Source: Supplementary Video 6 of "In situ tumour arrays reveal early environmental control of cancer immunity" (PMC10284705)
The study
The authors seed mouse pancreatic cancer cells (KPP line) into laser-made micropores in the skin of the mouse ear, follow the many small tumours that grow, and study how T cells are distributed in them and what they do there.

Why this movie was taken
It is part of testing a calcium reporter for T cell attack in living mice. It shows one tumour in an immunodeficient mouse given tdTomato+ T cells by transfer (nude in the caption and methods, Rag2-deficient in the figure legend), 12 days after seeding, with no bispecific antibody. Companion movies show tumours without transferred T cells, or with T cells plus an antibody linking them to tumour cells. Blue: mTagBFP2, marks tumour cells. Green: GCaMP6 in tumour cells, brighter when calcium rises. Red: tdTomato, T cells. In vivo two-photon imaging, single panel. The printed clock runs from about 7 s to 15 min 12 s; the methods give one image every 90 s for 45 min, so the true frame interval is unsure. Scale bar 50 µm.

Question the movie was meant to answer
Does calcium in the tumour cells change over time when T cells are present, and if so where and how often?

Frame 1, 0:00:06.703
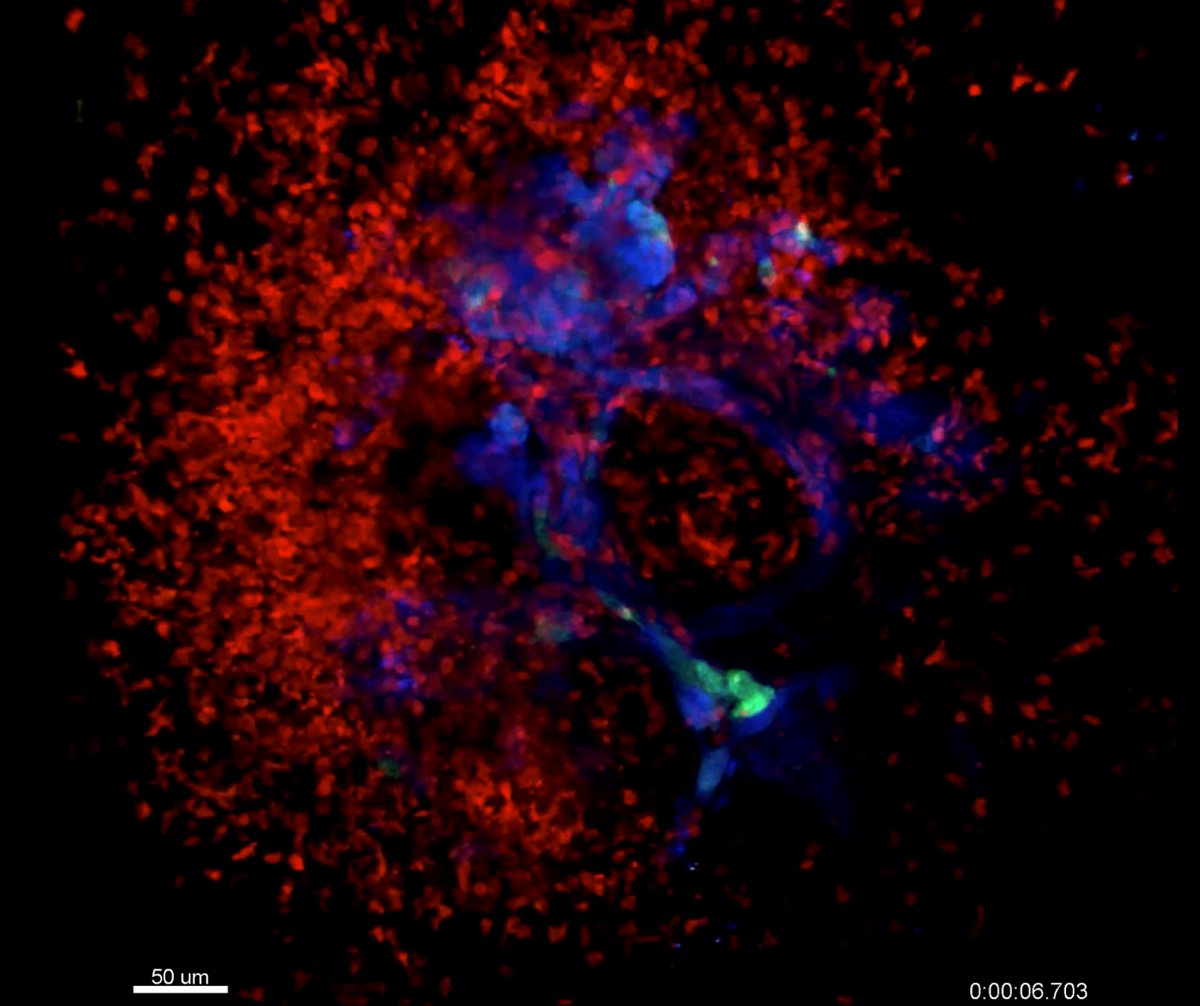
This is a small pancreatic tumour growing in mouse ear skin, heavily infiltrated by transferred T cells, with calcium raised in only a few tumour cells. The mTagBFP2-positive cells form a compact lobed nest, scattered smaller clumps, and thin strands that curve around a rounded space over 100 µm wide, probably a skin structure or the old micropore. The tdTomato-positive T cells pack densely along one flank, thin out on the other, and also lie among tumour cells in the nest and inside the ring, so at least some of the tumour is within their reach.

Resting cells keep cytosolic calcium very low. A cytotoxic T cell that recognises its target releases perforin, whose pores let calcium in, and GCaMP6 would report that as a brightening. Tumour cells can also raise calcium on their own, through store release, stretch or dying. With no bispecific antibody here, any attack must rely on the T cells' own recognition.

GCaMP6 is strongest in a small cluster on the strand below the ring, where T cells are rather sparse, with weaker spots in T cell-rich parts of the tumour. Contact alone therefore does not predict high calcium here. One frame cannot separate a brief flux from sustained elevation or uneven reporter expression; the coming frames test that.

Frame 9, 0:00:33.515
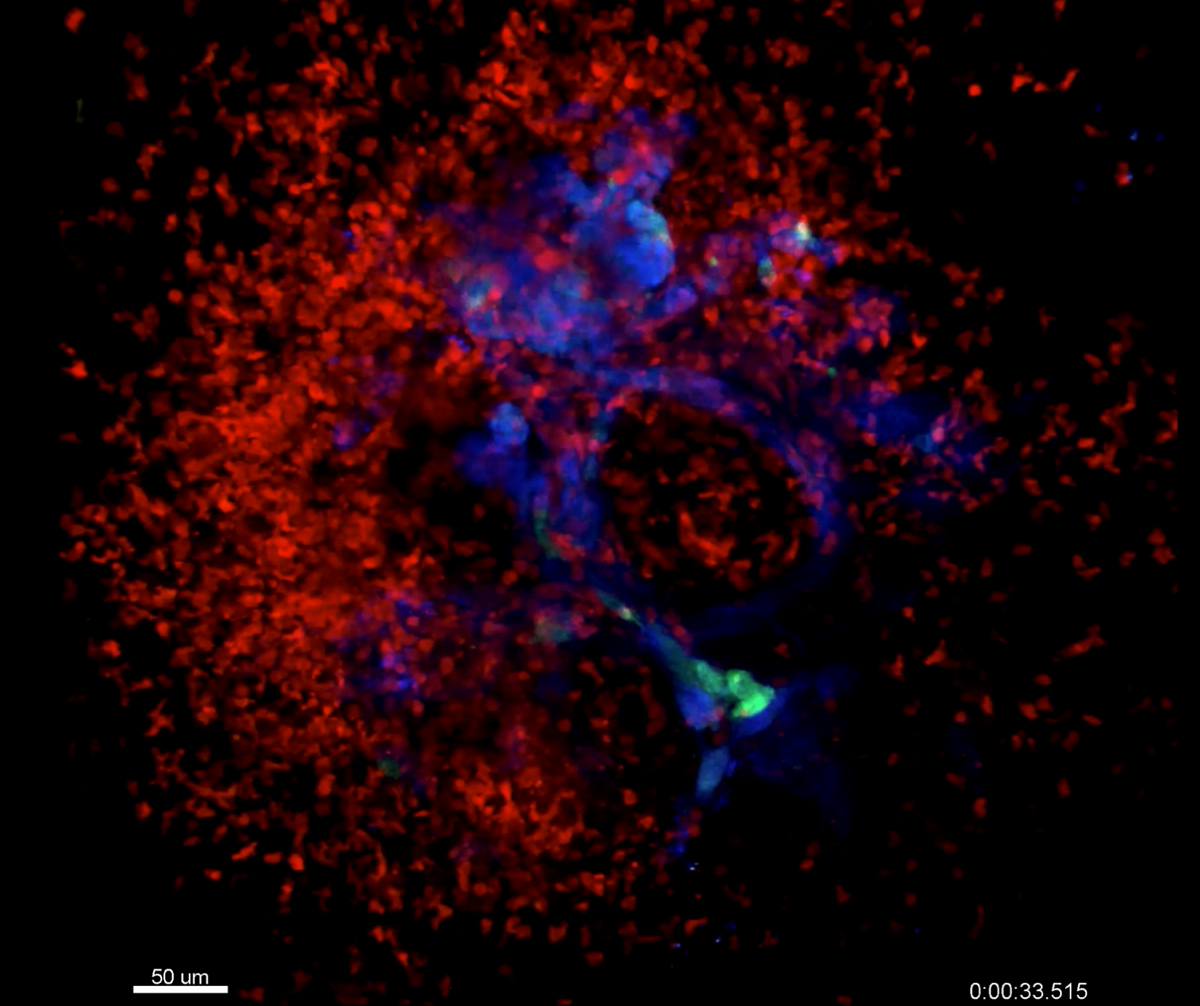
The tumour and its T cells did not visibly change over this interval. The GCaMP6-bright cluster on the strand below the ring keeps its shape and strength, the weaker spots in the T cell-rich clumps neither fade nor spread, and no other tumour cell lights up. This gives no sign of a new calcium flux, and the steady cluster fits sustained elevation or high reporter expression better than a transient of a few seconds.

The T cells also stay in place and keep their outlines, even the isolated ones outside the tumour. In other tissues, migrating T cells cover roughly 5–10 µm per minute, so 27 s should carry many of them a few micrometres. Such uniform stillness, in cells with and without tumour contact, is hard to explain by arrest on targets; probably these frames sample little new time, so persistent calcium remains unproven.

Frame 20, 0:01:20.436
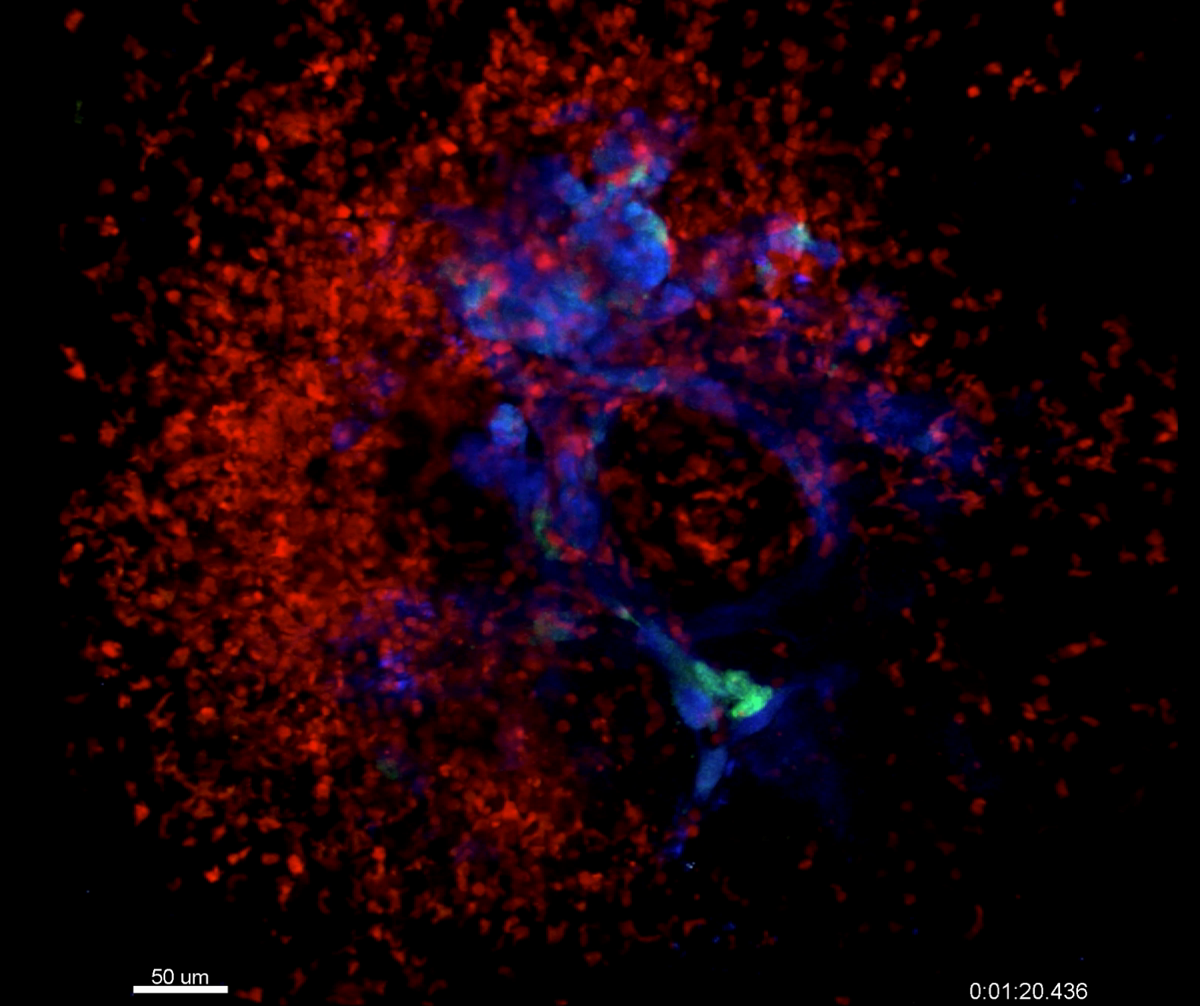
Tumour cells in two parts of the main nest raise calcium, each only for a short time or just beginning. A compact spot inside the nest lights up in GCaMP6 in one image and is gone in the next. As it goes, a small patch in the upper lobe, faint one image earlier, becomes bright, and GCaMP6 also rises slightly along one edge of the rounded cell group just below it. mTagBFP2 in the upper patch changes by only a few percent while GCaMP6 rises several-fold, so calcium rather than cells coming into focus explains it. A T cell lies beside or over this patch, which makes perforin-driven influx possible, but spontaneous store release would look the same, and overlap in the image does not prove contact.

The cluster on the strand below the ring stays bright, which strengthens the case for sustained calcium or high reporter expression.

T cells on the dense flank rearrange over a few micrometres, so they are motile, while many isolated ones keep their positions. They shift in steps between stretches of identical images, supporting the earlier suspicion that the stillness was sparse sampling; the calcium rises therefore cannot be timed to seconds.

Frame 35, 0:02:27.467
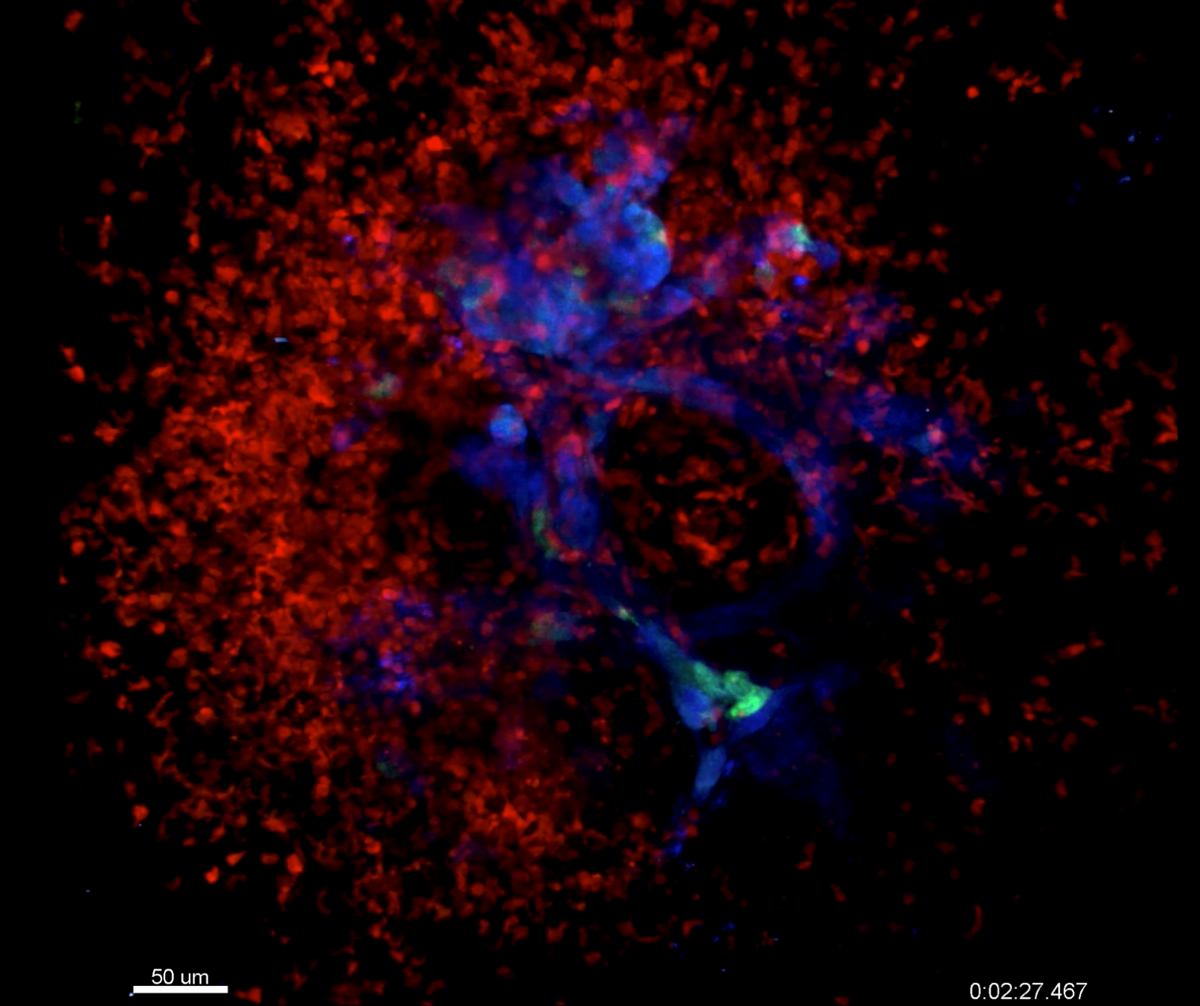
Calcium in the tumour cells is now changing from place to place: one site falls while another rises. The upper-lobe patch that had just brightened loses its GCaMP6 signal while its mTagBFP2 remains, so that rise was probably a transient that ended as cells pumped calcium out or into stores. A small, dim mTagBFP2-positive clump on the dense T cell flank, GCaMP6-dark until now, lights up. Inside the main nest the spot that flashed earlier comes back more weakly, with a second faint spot near it.

T cells surround the newly active clump, so a perforin hit is plausible there, and membrane repair after such a hit could give a brief flux like the one in the upper lobe. Spontaneous store release or a dying cell fits too, and no tumour cell visibly breaks up.

These changes arrive together with T cell rearrangement in a single step, so the order of events is unresolved. mTagBFP2 keeps its brightness and pattern at both sites across that step, so they report calcium rather than cells moving through focus. The cluster below the ring remains bright throughout, unlike these flickering sites.

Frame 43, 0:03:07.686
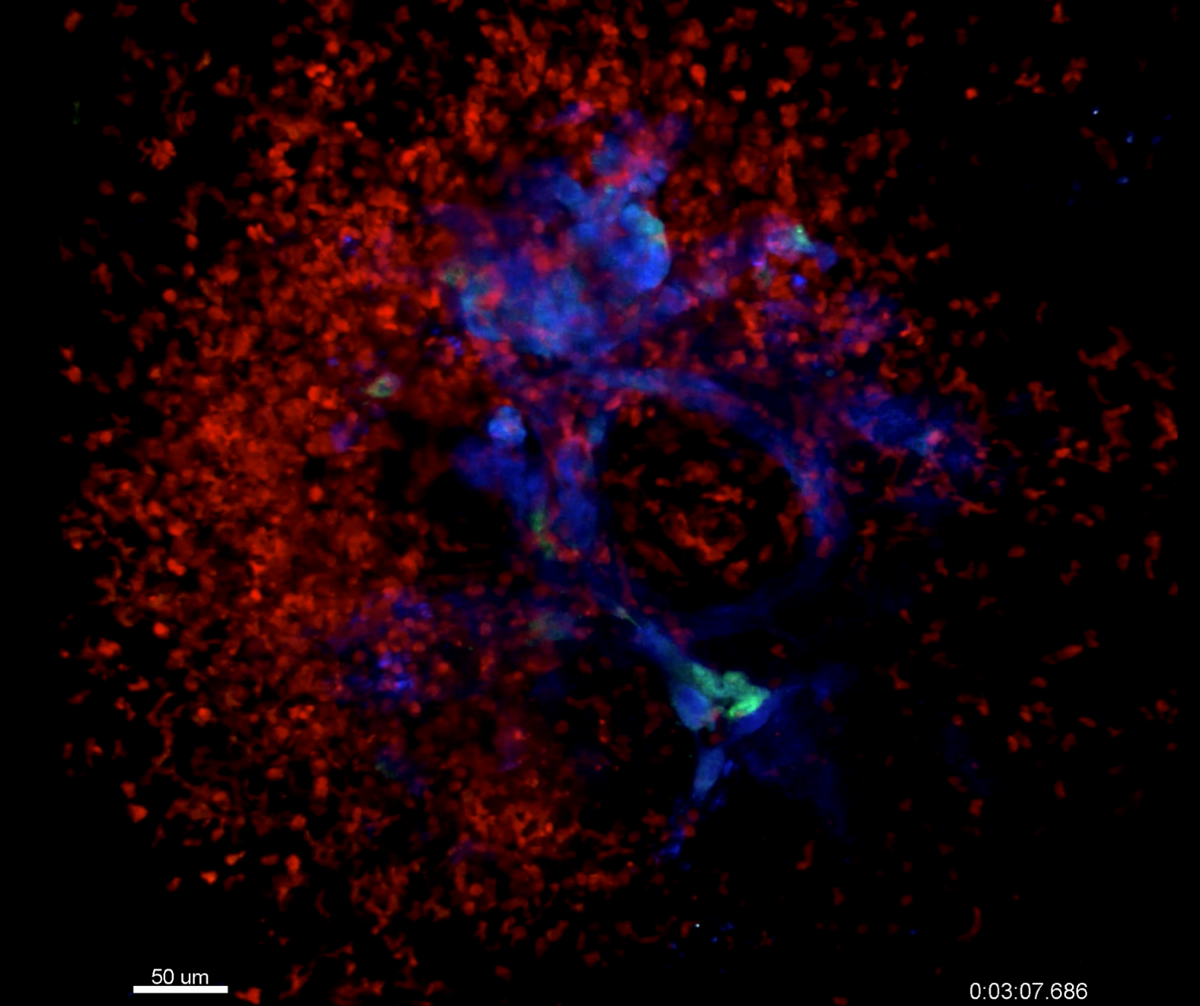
Calcium in the small tumour clump on the dense T cell flank falls and then rises again, so at least one tumour cell there can clear a calcium load and is not simply in the terminal overload of death. Its GCaMP6 signal disappears for one true image, most of the interval, while dim mTagBFP2 is unchanged, then returns brighter and more sharply outlined at the end. In that last step a cell at the nest edge facing the same T cell flank also brightens modestly.

T cells surround the clump throughout. In cultured melanoma cells, T cell contacts gave perforin-dependent calcium events lasting a median of 30 s, and about 90% were followed by target survival (PMC8410835); a repeated flux would fit that, and spontaneous store oscillations would too. T cells nearby rearrange in the same step as the return, so cause cannot be ordered.

Faint spots inside the main nest fade and the upper-lobe patch stays dark, consistent with brief, local fluxes. The cluster below the ring remains bright though weaker than at the start, and no tumour cell visibly breaks up.

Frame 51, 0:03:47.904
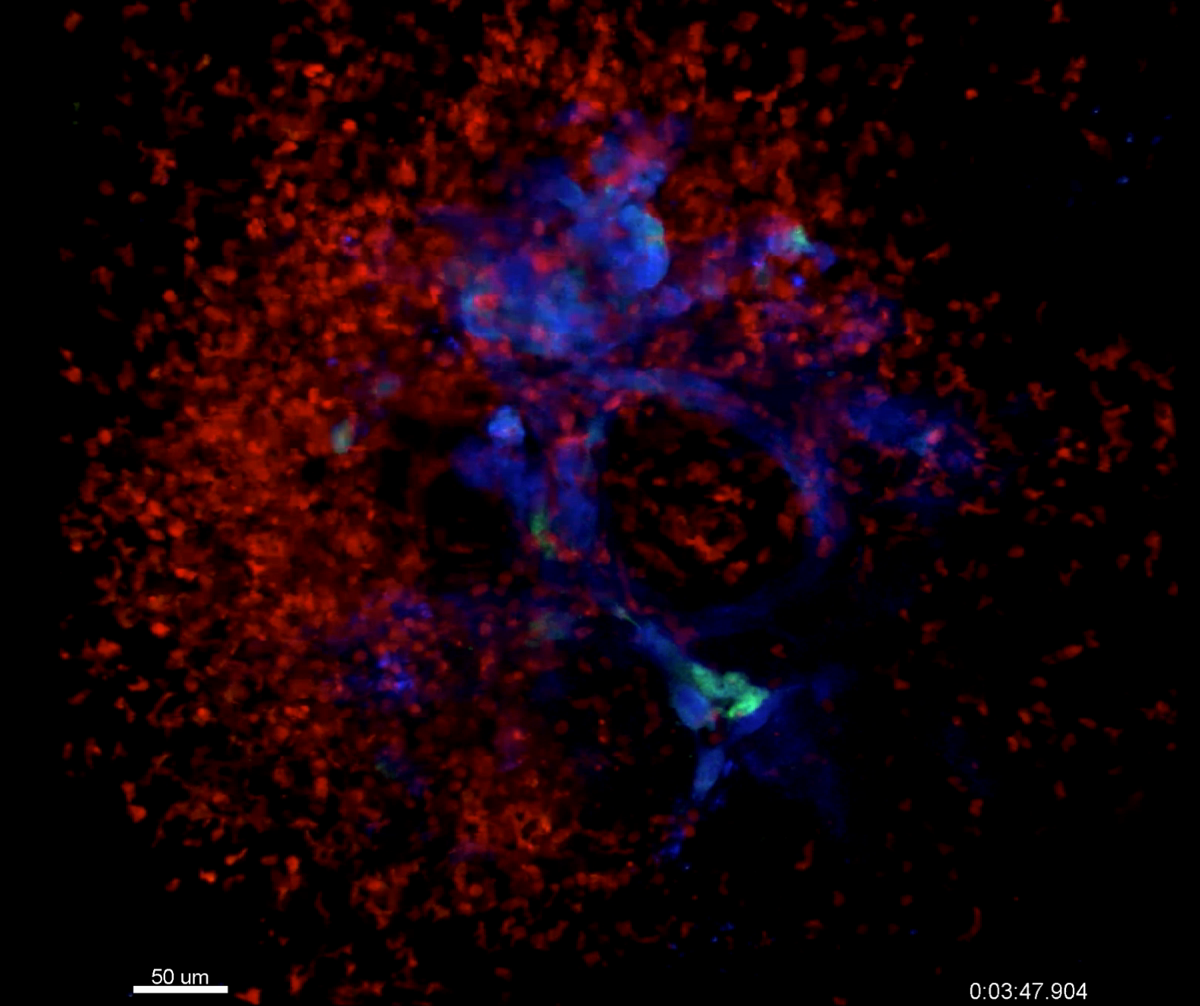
Calcium activity on the dense T cell flank passes from one small tumour clump to another. The flickering clump dims in GCaMP6 while its mTagBFP2 remains, and a second clump roughly 35 µm away, already mTagBFP2-positive but GCaMP6-dark, lights up. Because tumour cells were already there and their mTagBFP2 does not change, a local calcium rise is likelier than one bright cell moving or coming into focus.

T cells surround both clumps. At typical migration speeds one T cell would need several minutes to cross between them, so if these are perforin hits, different T cells probably delivered them. A diffusing signal such as ATP from a stressed cell, or independent store release, would also fit.

The nest-edge cell that had brightened modestly loses its GCaMP6 in the same step, with mTagBFP2 there steady, so it too probably had a brief calcium rise. The cluster below the ring stays bright, and no tumour cell visibly breaks up.

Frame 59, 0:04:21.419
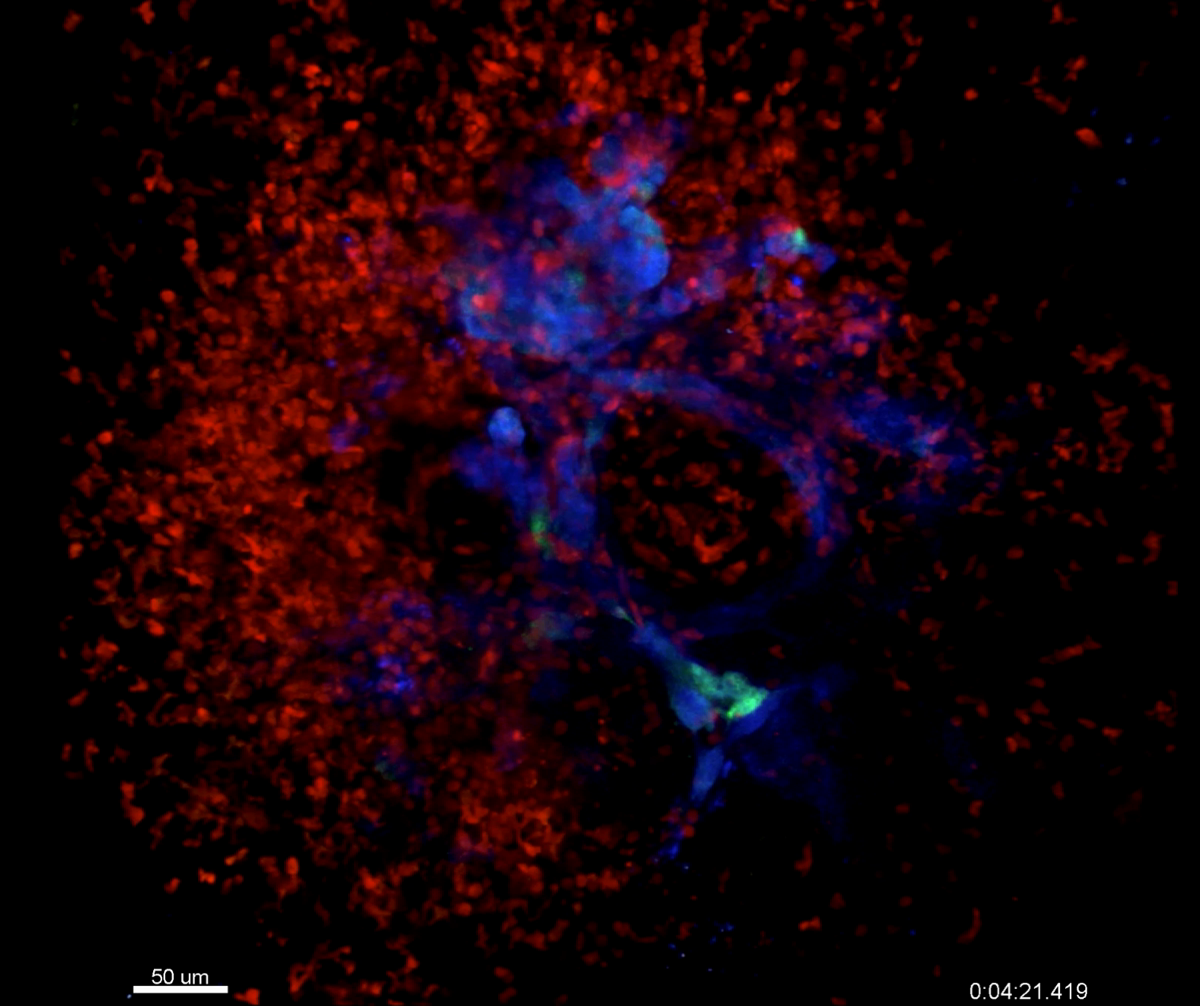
Both tumour clumps on the dense T cell flank have now returned to low calcium, and the cells appear to have survived the episode so far. The clump that lit up last loses its GCaMP6 signal, and so does the faint remainder in its neighbour, while dim mTagBFP2 stays in both. A lysed cell would be expected to leak a soluble protein, so its retention suggests intact membranes. That fits extrusion of calcium, with membrane repair if perforin was involved; spontaneous store release would end the same way. T cells still surround both sites, so the fall does not require them to leave.

The loss comes in one step, together with T cell rearrangement, after about 27 s of identical images. The rise in the second clump therefore lasted roughly one true image, which could be 90 s if the methods' interval holds. mTagBFP2 in both clumps keeps its brightness and shape, so a focus shift does not explain the loss.

No new clump lights up on the flank, so nothing supports a spreading signal, although the spot inside the nest brightens slightly. The cluster below the ring remains the brightest site but has lost roughly a quarter of its GCaMP6 signal since the start.

